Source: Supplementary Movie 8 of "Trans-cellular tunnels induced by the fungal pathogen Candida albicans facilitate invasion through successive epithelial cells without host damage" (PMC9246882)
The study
The authors add the fungus Candida albicans, which grows as filaments called hyphae, to cultured human epithelial cell layers, film the infection live, and ask what happens to host membranes as hyphae invade.

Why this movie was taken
It is a 3D rendering of a live recording of wild-type C. albicans on a confluent layer of Caco-2 (intestinal epithelial) cells expressing eGFP-galectin-3, a membrane damage reporter not shown here. Host plasma membrane and endocytic compartment were stained with CellMask (CM) before the fungus was added, so fungal membranes are not labelled. Magenta: CM labelling segmented in 3D. Orange: background giving host cell outlines. Top panel (XY): view from above; bottom panel (XZ): side view of the same volume. Z-stacks were taken every 10 min; the printed clock runs from 100 to 350 min, with 0 min set before the hypha first contacts the host cell. Imaging began 2 h after infection. No scale bar is visible.

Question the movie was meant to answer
How is the segmented host membrane label arranged in three dimensions within the cell layer, and how does it change over time during infection?

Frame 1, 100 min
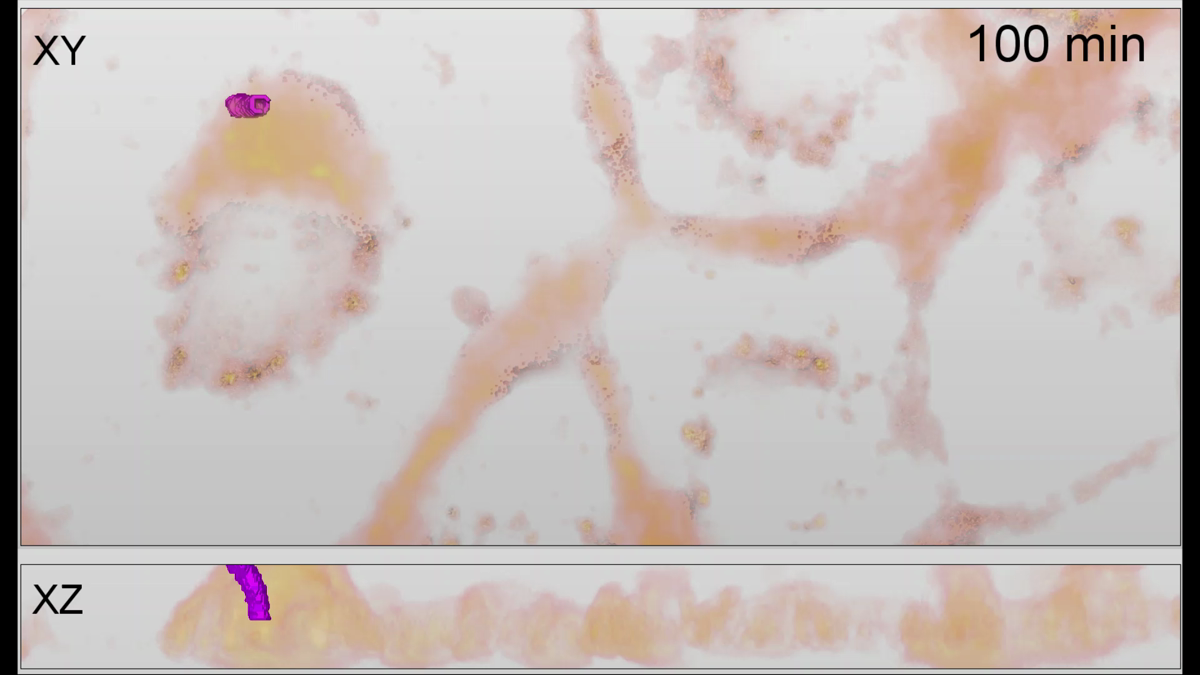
Caco-2 cells form a polarised intestinal sheet, sealed at their lateral borders and facing the fungus with their apical membrane. A C. albicans hypha extends at its tip and can press into such a cell or provoke its own uptake. In either case the host membrane may fold inward around the fungus as a sleeve, the invasion pocket, separating it from the cytosol; alternatively it may tear, helped by the fungal peptide toxin candidalysin. CellMask, loaded before infection, marks host membrane only, so the unlabelled hypha must be inferred from the membrane shaped around it. The experiment asks whether that sleeve lengthens with the hypha, and whether it stays continuous.

By 100 min, invasion is already under way at one site. The segmented host membrane forms a short, curved tube that, in side view, descends from the top of the imaged volume to roughly mid-depth in a tall, domed part of the layer. Its ring-like profile from above suggests a hollow sleeve, probably around a hypha entering from the apical side. Elsewhere, neighbouring cells keep recognisable outlines, with bright puncta that may be endocytic compartments. The tube does not reach the base of the layer, and this view cannot tell whether its membrane is intact.

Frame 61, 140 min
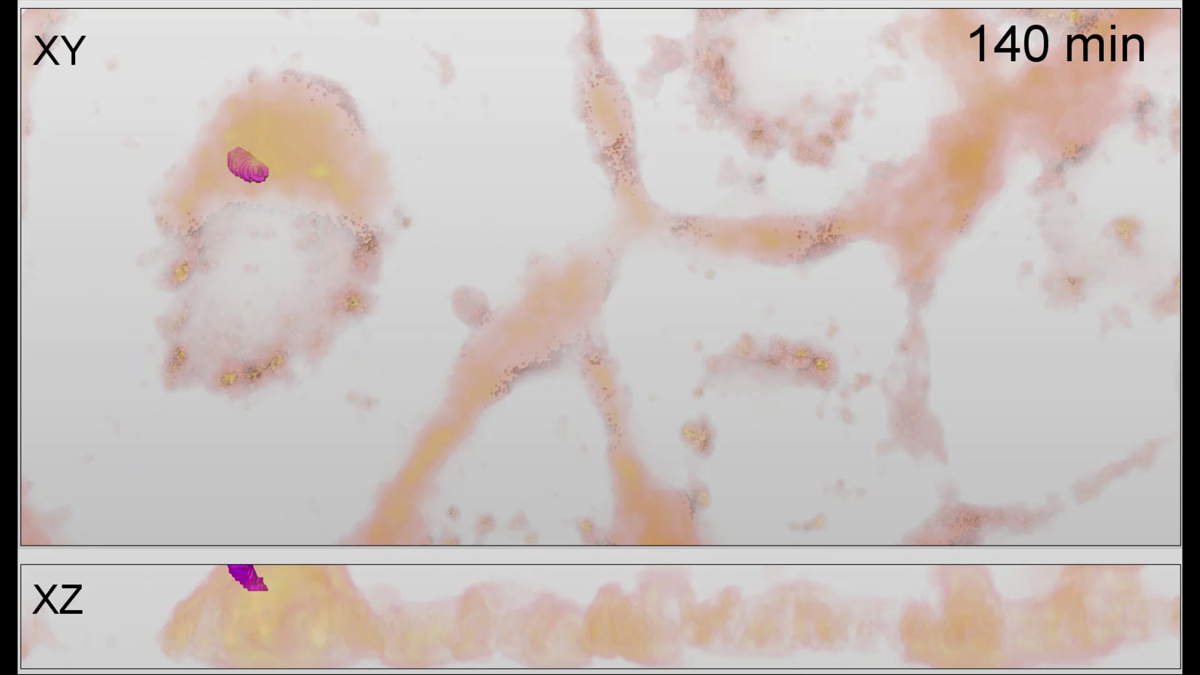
The invasion pocket persists but does not deepen over these 40 min. The host membrane still forms one narrow, tube-like sleeve, yet its inner end rises steadily from mid-depth to about half that depth. The sleeve also shifts sideways by nearly three tube widths, stands nearly upright at 110 min, then leans obliquely.

This does not look like simple downward lengthening with a growing hypha. The study's phase recording of this same site shows the hypha arriving beside a large round, vacuole-like body next to the nucleus, and the sleeve slides around the rim of that body. The cells there shift by only about one width over the same time, so the hypha is mostly being swept past the host contents, probably levered as its outer part grows against this obstacle. Focus drift could still change the apparent depth. Because the sleeve reaches the top of the imaged volume, its outer part may lie out of view, so a shorter visible tube need not mean membrane loss. No break is evident, but a segmented surface cannot exclude small tears.

The cell outlines are unchanged throughout, so they are a static reference; they cannot show how neighbouring cells respond, or reliably place the sleeve within the moving layer.

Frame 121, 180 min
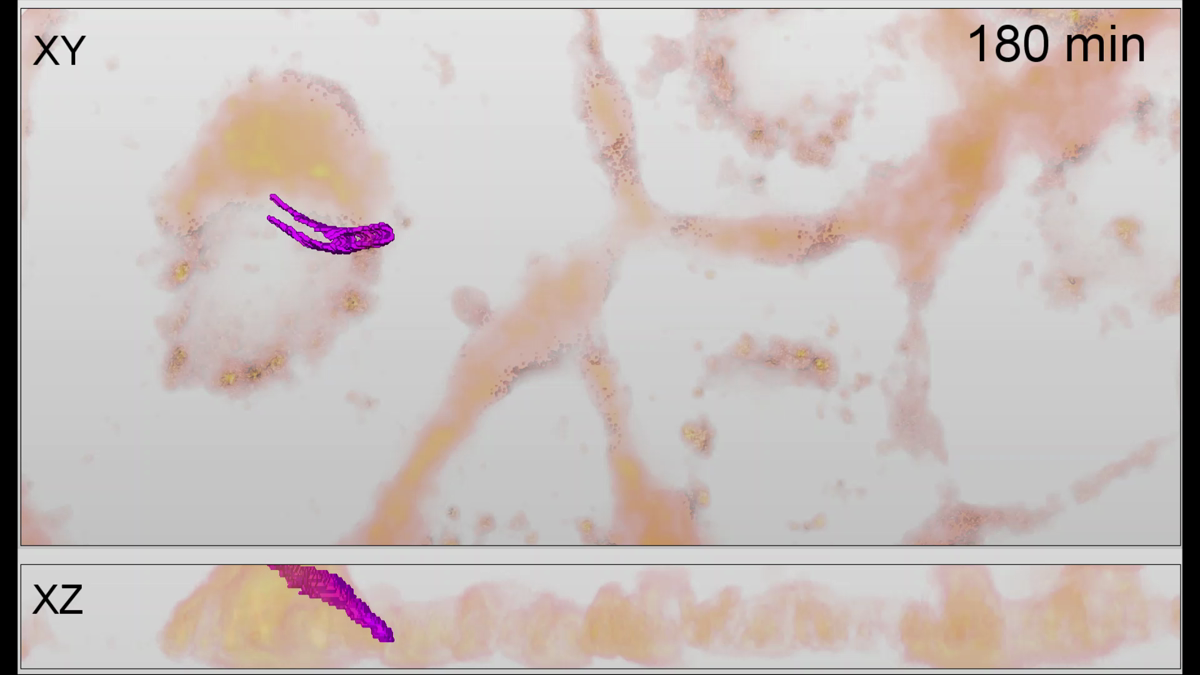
The invasion pocket now lengthens markedly, with host membrane continuing to follow the presumed hypha inward. Little changes by 150 min. By 160 min the sleeve's inner end lies about three sleeve widths further along and about three-quarters down the imaged volume. The visible sleeve gains about 8 µm in those 10 min, against roughly 0.3 µm per minute for C. albicans tip extension (PMC7488538), so growth alone is an unlikely cause. The study's phase recording of this site shows the hypha now lying flat past the round body it had been sliding around, while the cells move by less than half a width; a swing of the hypha into the cell is the likeliest reason. The end then advances more slowly, mainly sideways, by roughly one sleeve width or less per 10 min, as expected of tip growth.

From above, two parallel walls meet at a rounded inner end, fitting host membrane wrapped around an unlabelled cylinder. By 180 min the inner portion is more enclosed, while the outer part remains two rails. That gap could reflect missing membrane, but an oblique tube's roof is also easily lost in segmentation, so it is not evidence of rupture. The renewed length argues against lasting membrane loss earlier.

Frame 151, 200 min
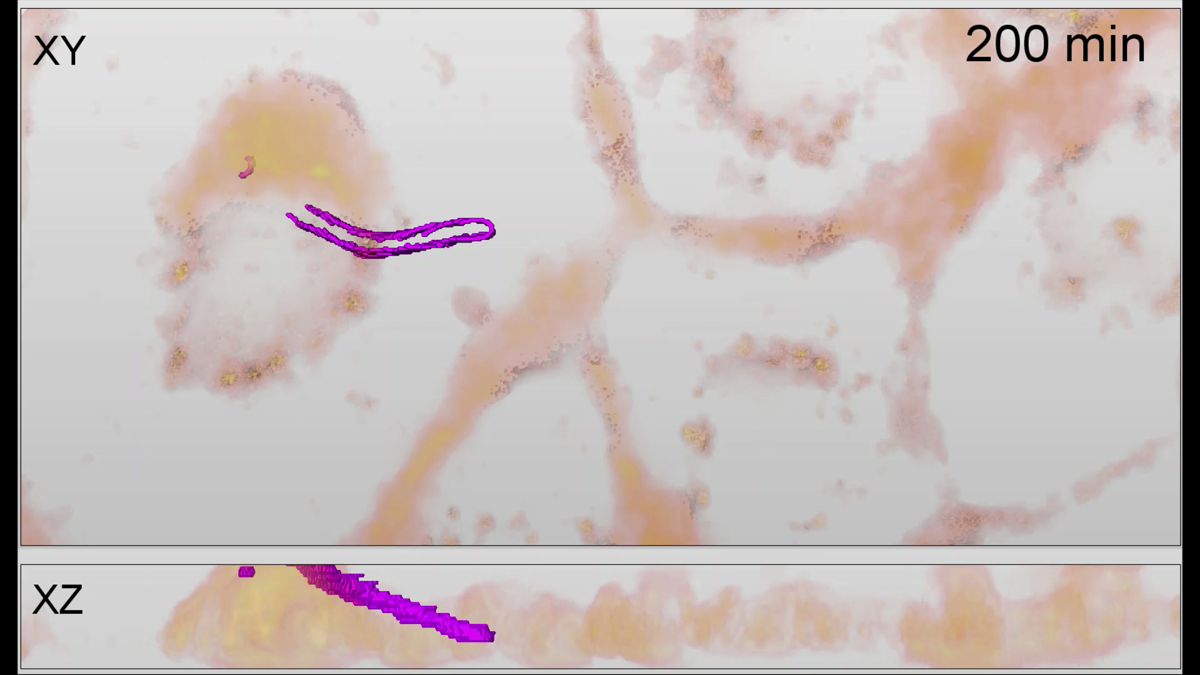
The invasion pocket is extending faster, as host membrane keeps pace with a hypha that now appears to grow along the layer rather than through it. The rounded inner end advances about two sleeve widths per 10 min at nearly constant depth, so the sleeve flattens. Its bend and visible outer end shift the same way, so tip growth accounts for only part of this. In the study's CellMask recording of the same site the cells themselves shift forward by about two-thirds of a width at 190 min but hardly at 200 min, so specimen movement adds to the first step and hyphal pushing probably to the second. Such lengthening needs added membrane, perhaps drawn from the surface or endocytic stores; the source is not resolved.

The tip now lies beyond the domed outline. That outline is mostly the label-rich zone around the first cell's nucleus rather than its border, which lies further ahead, so the sleeve is still crossing the first cell. The membrane still caps the tip, whereas the roof visible at 180 min is gone. As the tube flattens, poor axial resolution would hide its roof and floor, so this is not evidence of rupture. A small separate membrane piece appears near the top at 200 min, its origin unclear.

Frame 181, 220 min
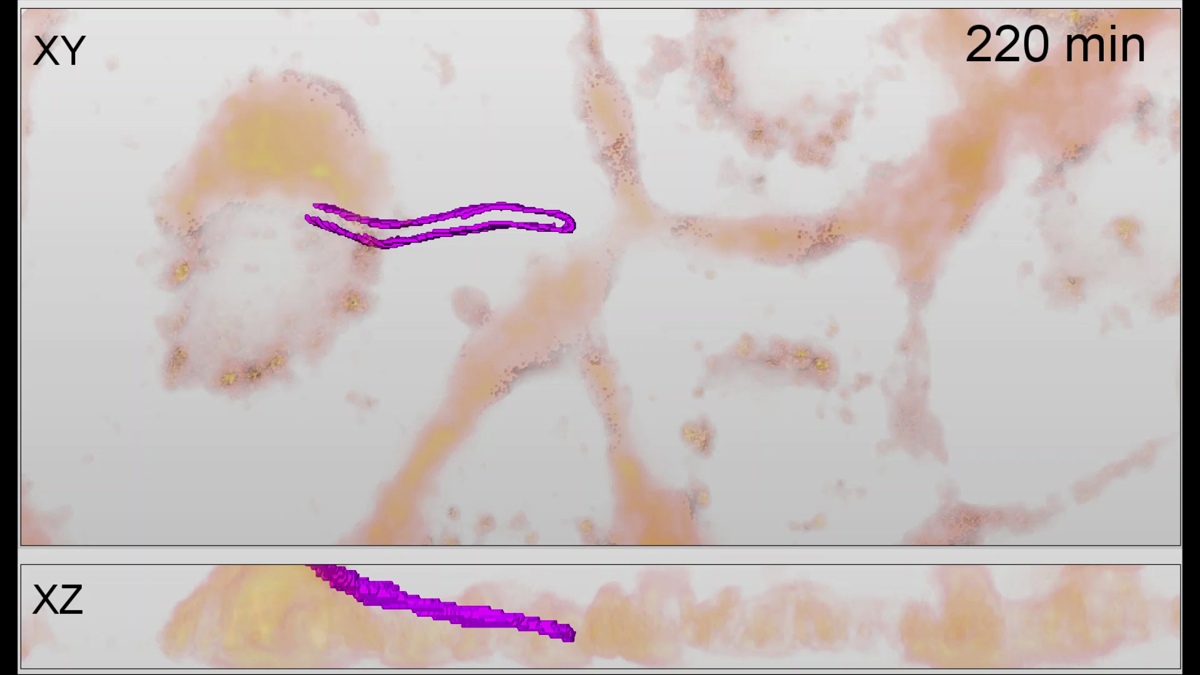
The invasion pocket keeps lengthening, now mostly at its inner end, so host membrane is probably being added or drawn along as the hypha's tip grows. The rounded end advances about one and a half sleeve widths by 210 min and about two more by 220 min, whereas the old bend and visible outer end each shift less than one width over the whole interval. The stretch beyond the bend grows by about half, making tip extension a larger contributor than before, although about half a width of the last step is the whole specimen moving.

The tip stays at similar depth while the membrane behind it rises and curves gently. The growing hypha may be bending against resistance from the cell's contents, although focus drift could also lift the sleeve. The small separate piece reaches the top of the volume at 210 min and is absent at 220 min, so it may have left view rather than broken down.

The sleeve approaches a junction between neighbouring cells. In the study's CellMask recording of this site its tip is still inside the first cell, about 2 µm short of that border at 220 min. Its end remains capped, with no visible gap there.

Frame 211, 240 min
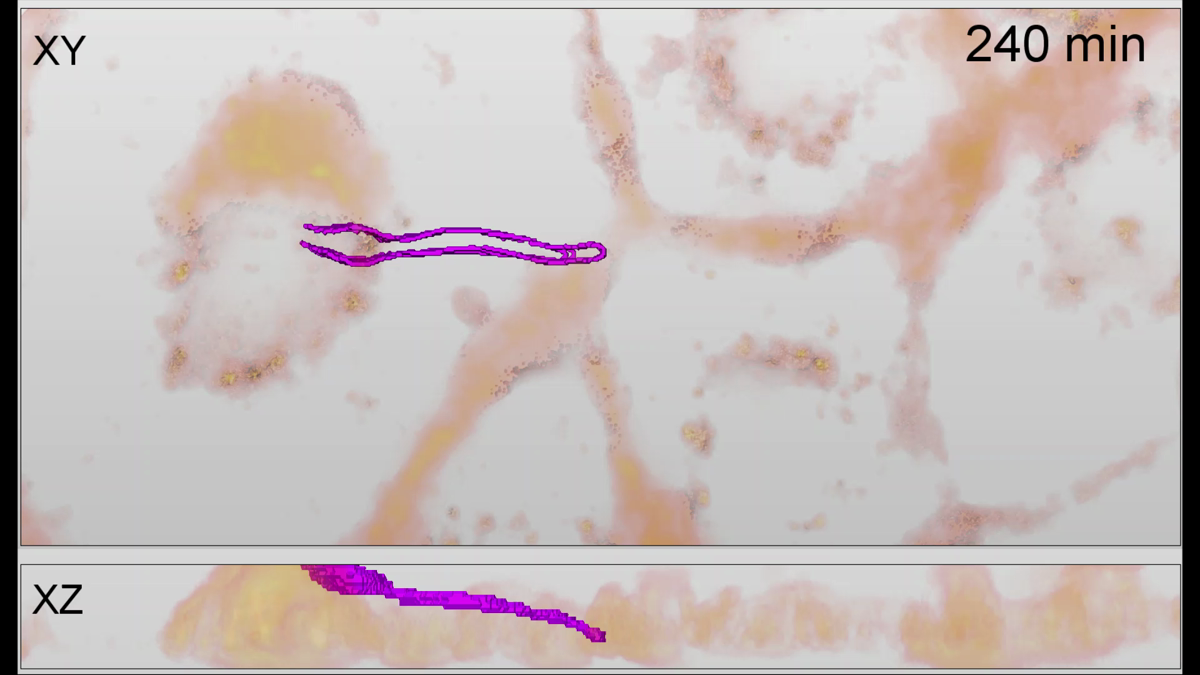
The invasion pocket keeps lengthening as its tip runs up against a cell border, and part of the presumed hyphal growth now seems to push backward instead of forward. The capped end advances about one sleeve width by 230 min and mainly sideways by 240 min, while the stretch between it and the bend grows by roughly two widths overall. The bend slides back toward the visible outer end, and the middle rises while the end holds its depth and dips more steeply, as expected if a hypha met resistance and buckled. The study's CellMask recording of this site shows the tip just short of the border at 230 min and touching it by 240 min, so that border is a likely source of resistance. C. albicans filaments are known to buckle and push back when growing into stiff material (PMC7488538).

By 240 min the whole sleeve has also shifted sideways by about two-thirds of a width. Rather more than half of that is shared by the surrounding cells, so specimen movement explains much of it and movement of the hypha the rest. A membrane bridge appears behind the cap where the tube steepens; it is probably roof or floor becoming resolvable, supporting the earlier view that the gaps are not rupture. The sleeve widens near its outer end, for unclear reasons.

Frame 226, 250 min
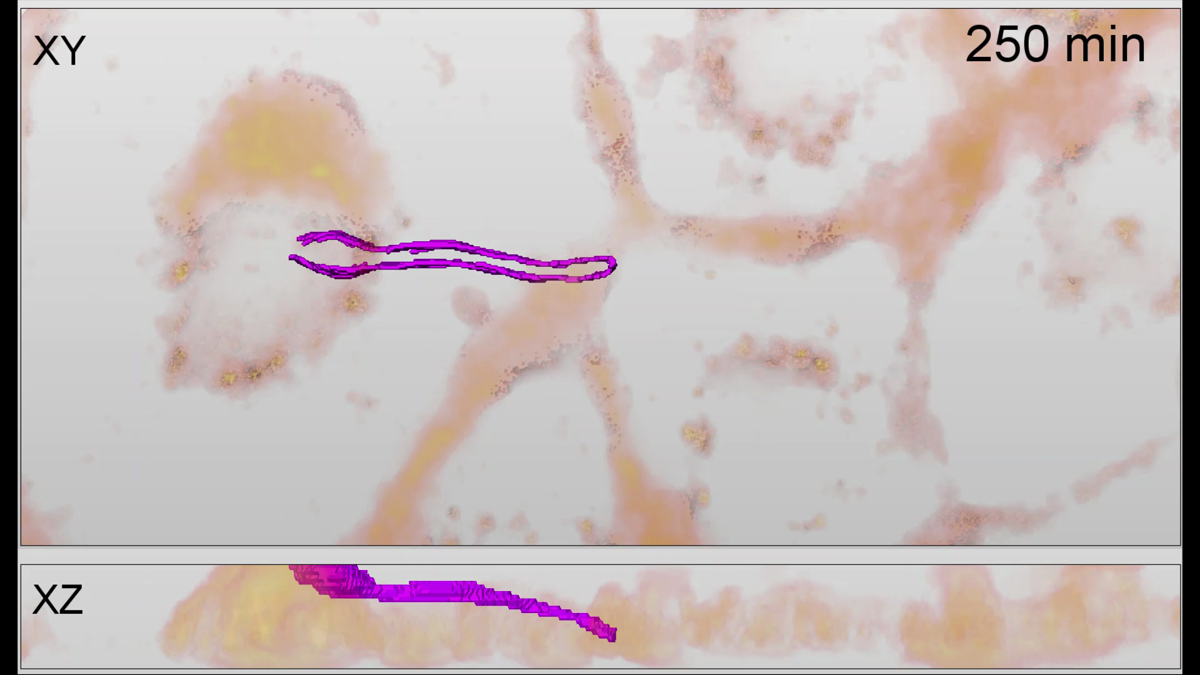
The invasion pocket keeps lengthening at both ends, fitting a hypha that still extends but is held at the cell border ahead. The capped inner end advances only about half a sleeve width, while the visible outer end slides back by a similar amount. The middle rises again as the tip holds its depth, so the arch steepens, which continues to favour buckling. The whole sleeve also moves sideways by about half a width in the same direction as before. In the study's recording of this site the cells hardly move in these 10 min, so the backward and sideways shifts belong to the hypha and its sleeve, not to drift.

Host membrane remains closed around the presumed tip, which now lies in the border itself. The bridge behind the cap has already vanished, so it was probably label near the segmentation threshold and is weaker support for a hidden roof or floor than I suggested. The wide outer portion persists as a bulb narrowing to a neck. The phase recording shows a hypha of ordinary thickness running through it, so the bulb is host membrane standing away from the fungus near the entrance, a local widening of the pocket whose cause is unknown.

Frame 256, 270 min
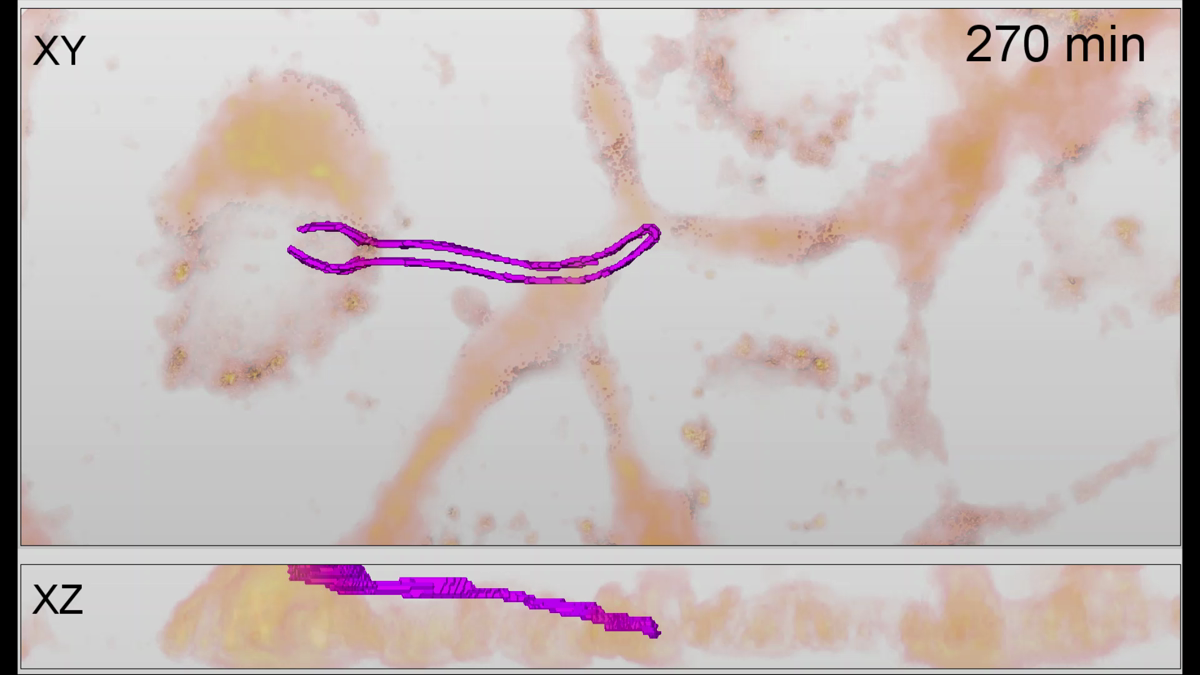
The invasion pocket lengthens and turns sideways as its tip presses into the cell border and is deflected along it. Its inner end advances about one and a half sleeve widths by 260 min, then less than one by 270 min, at nearly constant depth. Most of the curve lies in newly formed sleeve, which fits redirected tip growth better than swinging of the whole hypha. In the study's CellMask recording of this site the tip hooks against the border and draws it out to a point, without passing beyond it. C. albicans hyphae are known to reorient on contact (PMC4371639), but passive deflection by the border is equally possible.

The push-back has not ended. Measured against the cells, the tip gains only about half a width between 260 and 270 min while the outer sleeve slides back by more than that, so growth is probably bending the hypha rather than moving its tip. A ring-like fungal profile just outside the entrance, seen in phase, is probably a bent stretch viewed end-on.

Host membrane still closes around the presumed tip and follows the turn, although the cap looks narrower. A crossbar at the bulb's neck at 260 min is gone by 270 min, so it is probably marginal segmentation rather than a lasting partition.

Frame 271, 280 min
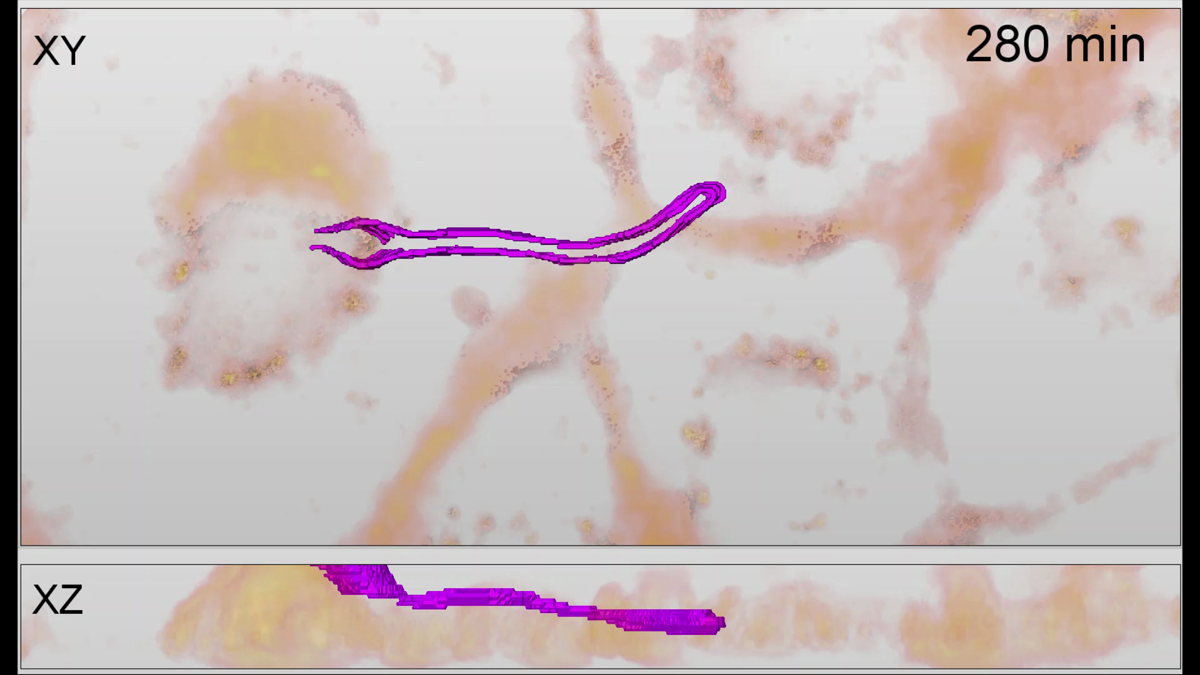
The invasion pocket surges forward as the hypha passes the cell border that had held its tip. The capped end advances about three sleeve widths, the largest step since the jump by 160 min. The bulb moves the same way by about one width, so roughly two widths are probably new sleeve and the rest is sliding. In the study's recording of this site the cells shift the opposite way, so the tip's gain on its host is nearer four widths, about 9 µm. The arch behind the tip lowers and the bulb sinks, while the terminal stretch levels out, and the ring-like hyphal profile outside the entrance has broken up. Together these favour release of a buckled hypha, as growth stored in the bend moves forward at once.

Host membrane still closes around the presumed tip. In the CellMask recording the sleeve now lies beyond the junction, inside a second cell, where it forms a gap in the galectin-3-filled cytosol; label is brighter where it crosses the border. Whether the second cell's membrane was pushed in or the first sleeve carried through is not resolved.

The bulb travels with the sleeve around a hypha of ordinary thickness, which weakens my flared-entrance idea and favours locally loose host membrane.

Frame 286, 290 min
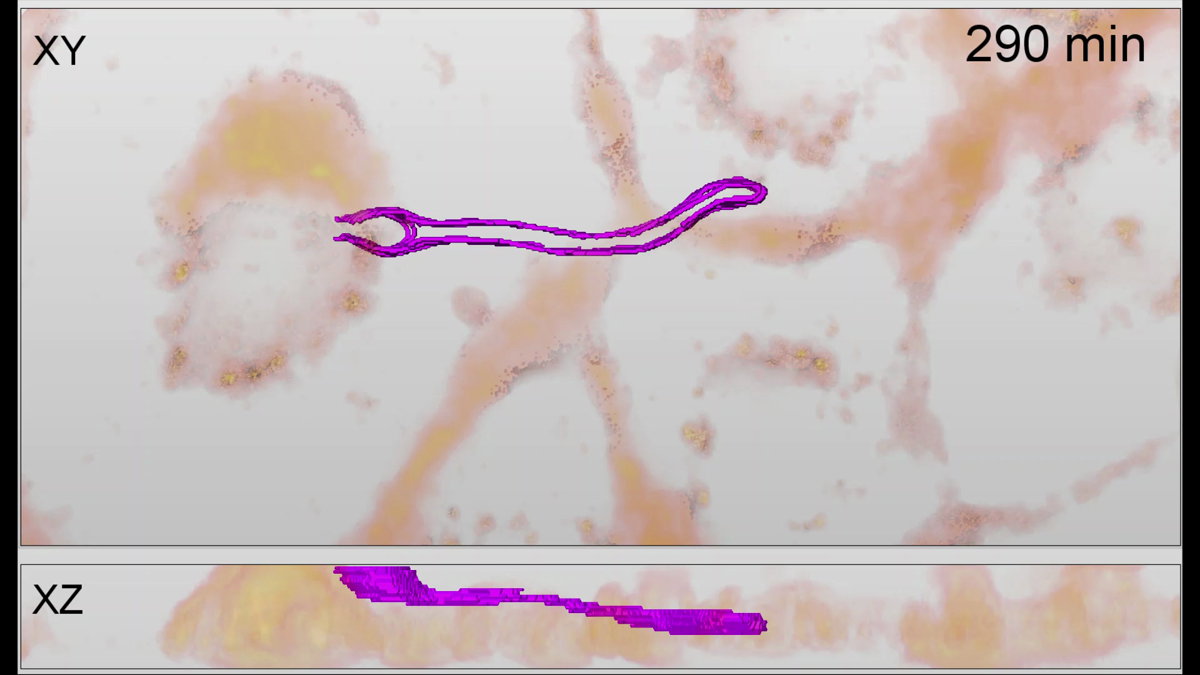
The invasion pocket keeps advancing through the second cell, with more of its movement now sliding and less of it new sleeve. The capped inner end moves about one and a half sleeve widths, while the bulb and outer end follow by about one, leaving roughly half a width of net lengthening. Only about a third of a width of this is movement of the whole specimen. The arch behind the bulb flattens further at nearly unchanged tip depth, consistent with continued release of buckling.

Host membrane still closes around the presumed tip as it turns back toward its earlier heading, making an S-shape. Measured against the cells, the first curve moves forward by less than half a width while the bulb behind it gains more, as if the hypha were threading past a fixed point. That curve lies where the sleeve crosses the border between the first and second cells in the study's CellMask recording, so the border probably holds the bend in place.

A curved band again crosses the bulb's neck, following a partial flap at 280 min. Its recurrence there makes my dismissal of the 260 min crossbar too strong: it may be a real fold of host membrane where the wide part meets the close-fitting tube, detected intermittently. The hypha inside is not rounded there.

